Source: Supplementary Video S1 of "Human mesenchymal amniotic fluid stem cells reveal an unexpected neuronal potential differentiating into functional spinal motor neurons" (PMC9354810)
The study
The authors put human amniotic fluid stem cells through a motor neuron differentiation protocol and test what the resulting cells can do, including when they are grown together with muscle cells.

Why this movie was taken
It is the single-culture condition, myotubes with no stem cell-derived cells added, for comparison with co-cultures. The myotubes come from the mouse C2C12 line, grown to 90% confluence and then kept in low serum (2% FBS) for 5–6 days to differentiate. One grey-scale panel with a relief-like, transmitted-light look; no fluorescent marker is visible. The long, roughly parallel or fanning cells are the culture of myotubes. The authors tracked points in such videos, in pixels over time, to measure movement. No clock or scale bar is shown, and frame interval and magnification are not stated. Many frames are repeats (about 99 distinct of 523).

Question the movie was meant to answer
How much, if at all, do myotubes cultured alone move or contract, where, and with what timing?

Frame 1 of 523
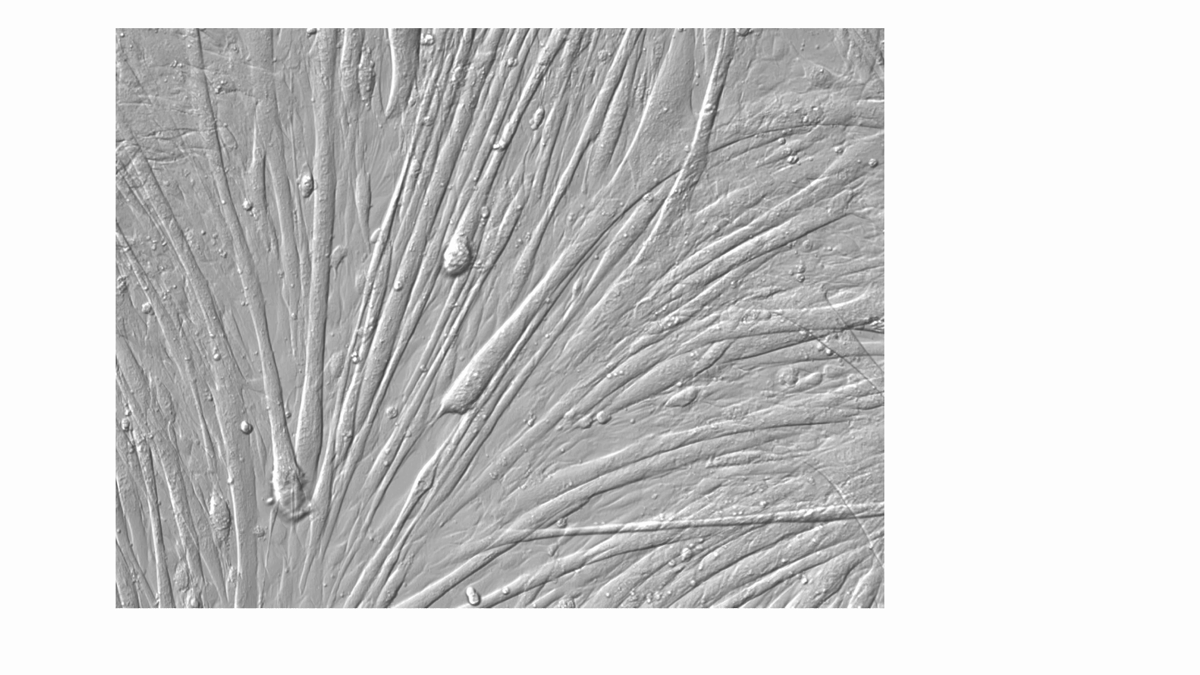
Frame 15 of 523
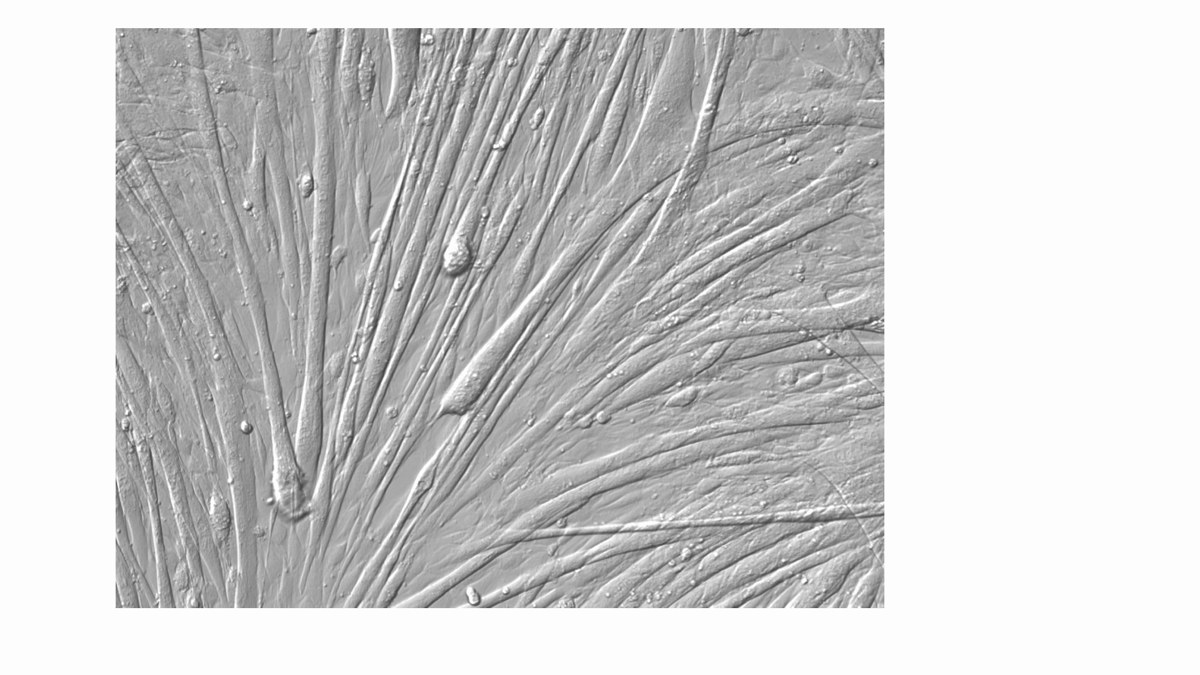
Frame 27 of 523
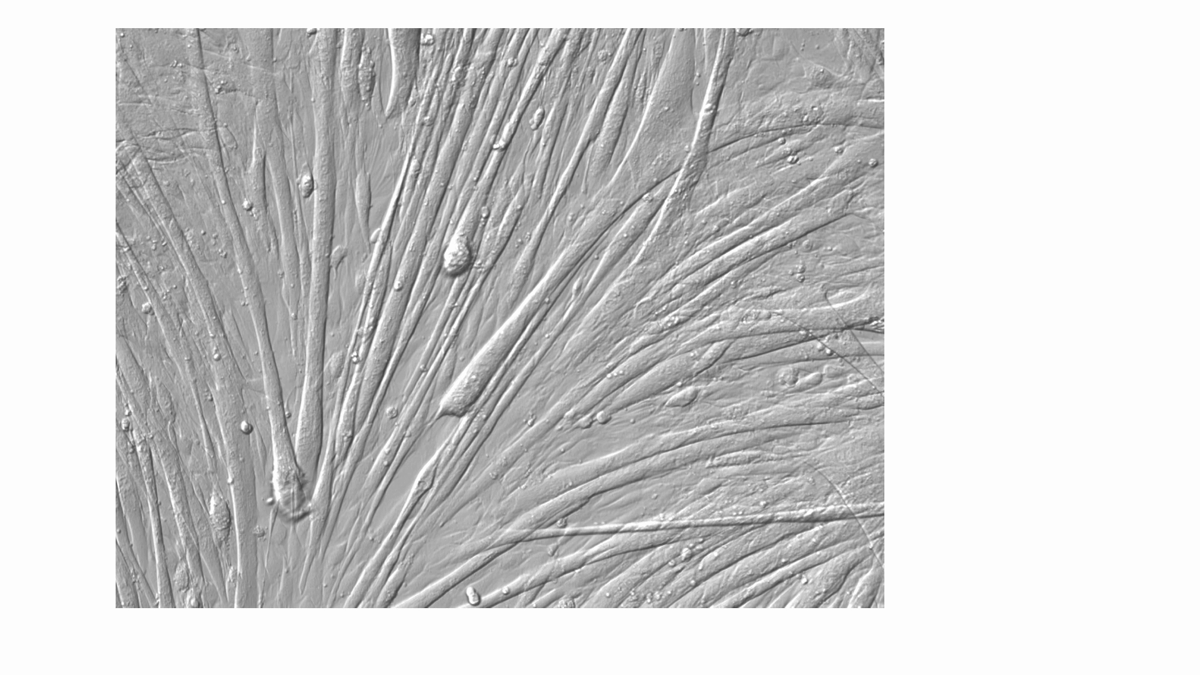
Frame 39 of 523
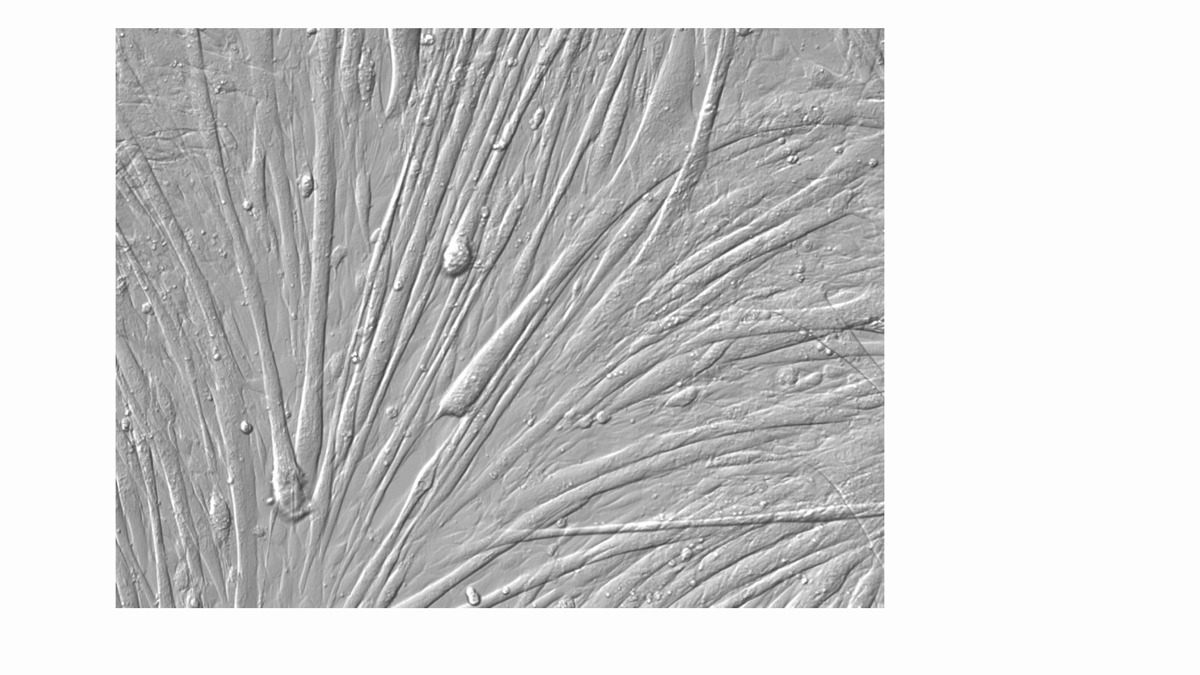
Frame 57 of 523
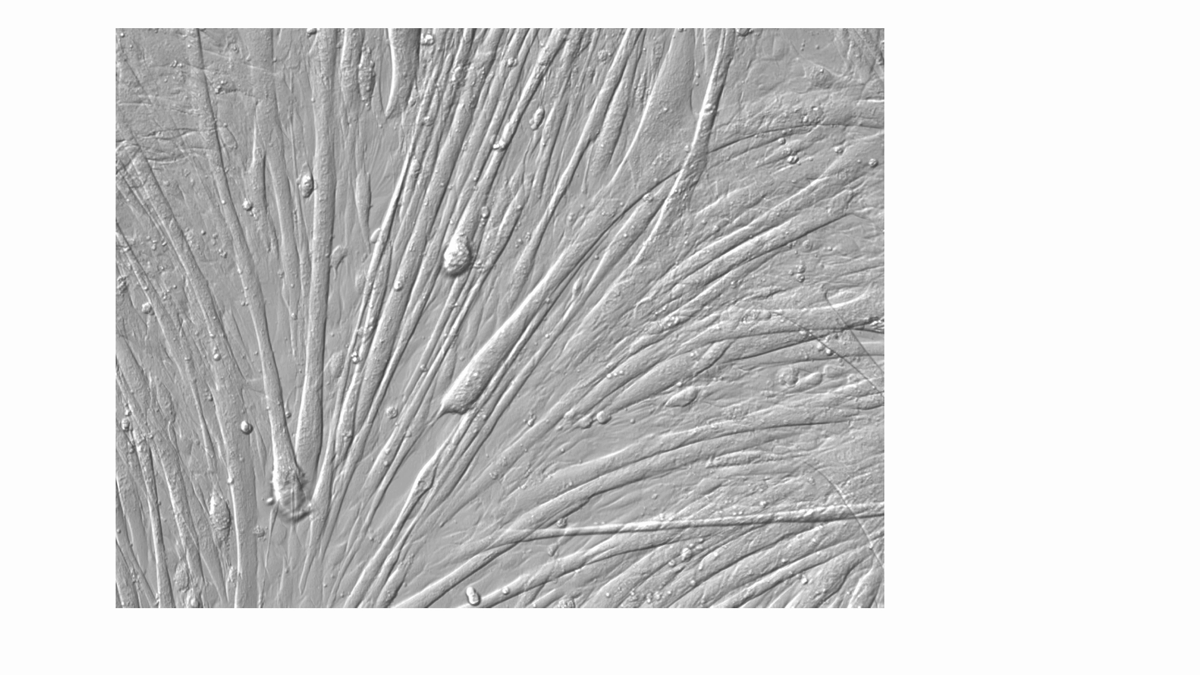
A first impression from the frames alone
A myotube without added neurons beats at near-constant spacing and amplitude. The tip edge in the kymograph makes nine pull-backs, at about frames 56, 105, 159, 214, 268, 323, 377, 426 and 480, and returns to nearly the same two positions each time. The other bulbous ends and distant bundles do not move in step. Innervation was not available to this culture, so the muscle probably carries its own pacemaker, either oscillating membrane voltage or cyclic calcium release. Spontaneous contraction is known in some C2C12 cultures, so the open points are the regularity, the restriction to one cell and the source.

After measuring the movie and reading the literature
A lone muscle cell beats without nerve cells
In one film of muscle cells with no nerve-like cells added, a single branched cell shortens nine times at nearly even spacing, while no tracked region outside its connected patch follows the rhythm.

What cannot be settled comes first: the files hold no calcium, voltage or drug data and no frame interval, so the pacemaker's nature and true rate are untested.

This movie was the negative side of a comparison: muscle cells with no stem cell-derived motor neurons. One cell in it beats. A thick, branched myotube with a swollen tip shortens and re-extends throughout. The tip gives nine onsets spaced 8.77 images apart with a CV of 2.6%, and travels about 4.4 pixels with little change. The file opens with the cell already contracted. Each cycle has quick shortening, a short hold and slower re-extension, as a muscle contraction should.

Each image is held for six frames and the beat recurs about every nine images, so I first suspected a looped clip. It is not: no two cycles match, cycles contain eight or nine images, and the field drifts slowly. Nor is it stage or focus. All in-rhythm tiles form one connected patch, and tip, shaft and both limbs drop at nine of nine beats. Away from it, 598 of 599 tiles move 0.2 pixel or less, although the same test found added motion of 0.1 pixel in 40 of 40 trials. The tip moves up and right while both limbs move back toward it, so the structure shortens from both ends. A thin strip below the tip also moves, probably pulled.

The first reader's observation stands. That the muscle carries its own rhythm is likely, since no neuronal cells were added, but inferred; voltage and calcium clocks are not separated.

The authors say myotubes alone showed 'no or very weak' activity, citing this video. Their graph shows a low baseline and isolated spikes, not a regular train, and its still does not look like this field. The movement is acknowledged, the rhythm is not.

Contraction without nerve is established in mouse and rat myotubes and in C2C12, and robust contraction is rare in conventional C2C12 dishes. One beater is therefore ordinary; its measured evenness is the small addition.

The co-culture in Video 2 also beats regularly, collectively, every 9.8 images. If the frame interval is shared, it is larger but no faster than this cell, so regular beating alone would not prove nerve-driven pacing. But this is one cell against one field, the intervals differ, and the co-culture was older and in another medium. I give a shared muscle clock about 12%.

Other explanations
1. Looped clip: about 1%. For: near-constant period. Against: no matching images, cycles of 8 or 9 images, drift.
2. Stage, medium or focus pulsation: about 1%. Against: still surroundings measured with a sensitivity of 0.05-0.1 px, and opposed motion of the two ends.
3. Passive pull by a contracting neighbour, or several attached cells: about 4%. For: the in-phase strip below the tip (0.30 px at the tile tested, up to about 0.7 px), and no membrane label. Against: motion is largest in the thick cell.
4. Outside electrical or light pacing: about 3%. No stimulus is described in the passages read, but illumination history is not given. The other cells do not respond.
5. Aliasing, a faster beat sampled too slowly: about 15%. It would change the rate, not the contraction. Against: smooth folded waveform with shortening faster than re-extension. It cannot be excluded without the frame interval.

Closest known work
Nearest: PMC6555731 (opened) states that C2C12 myotubes can spontaneously contract and supplies a video of one such myotube on patterned gelatin. Left as new here: only the measured evenness and two-ended shortening of one cell among still neighbours; the rhythm was not described in the passages read there.
PMC6190753 (opened): mouse primary myotubes contract without nerve; reviews sodium, calcium and acetylcholine-receptor sources and low-frequency rhythms. Different cell source, electrical recording of networks.
PMC7411013 (opened): C2C12 alone on soft gelatin contract strongly from about day 10; many cells, no rhythm analysis.
PMC5095645 (opened): neuron-free rat myotubes, some bifurcating, contract spontaneously with action potentials.
PMC4650824 (opened): C2C12 hardly contract robustly under conventional culture, consistent with one beater in the field.
PMC12717204 (opened): spontaneous C2C12 twitching after 3 weeks.
PMC7599749 (opened): human myotubes without nerve did not contract; a contrast.

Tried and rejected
Looped clip, whole-field motion and focus pulsing: rejected. In-phase motion elsewhere: 1 connected patch only; 1 of 599 outside tiles had R2 > 0.3, and one moved 0.49 px with no beat shown. Travelling wave from tip to limbs: apparent lags are mostly under 0.5 image, so no start site is claimed. Absolute rate: the figure's roughly 85 s axis resembles the 86 updates, hinting at about 1 s per image and a beat near 9 s, but the plotted field does not look like this movie, so not adopted. Shared pace with co-culture: weakened by the 8.8 against 9.8 difference and by different age and medium.

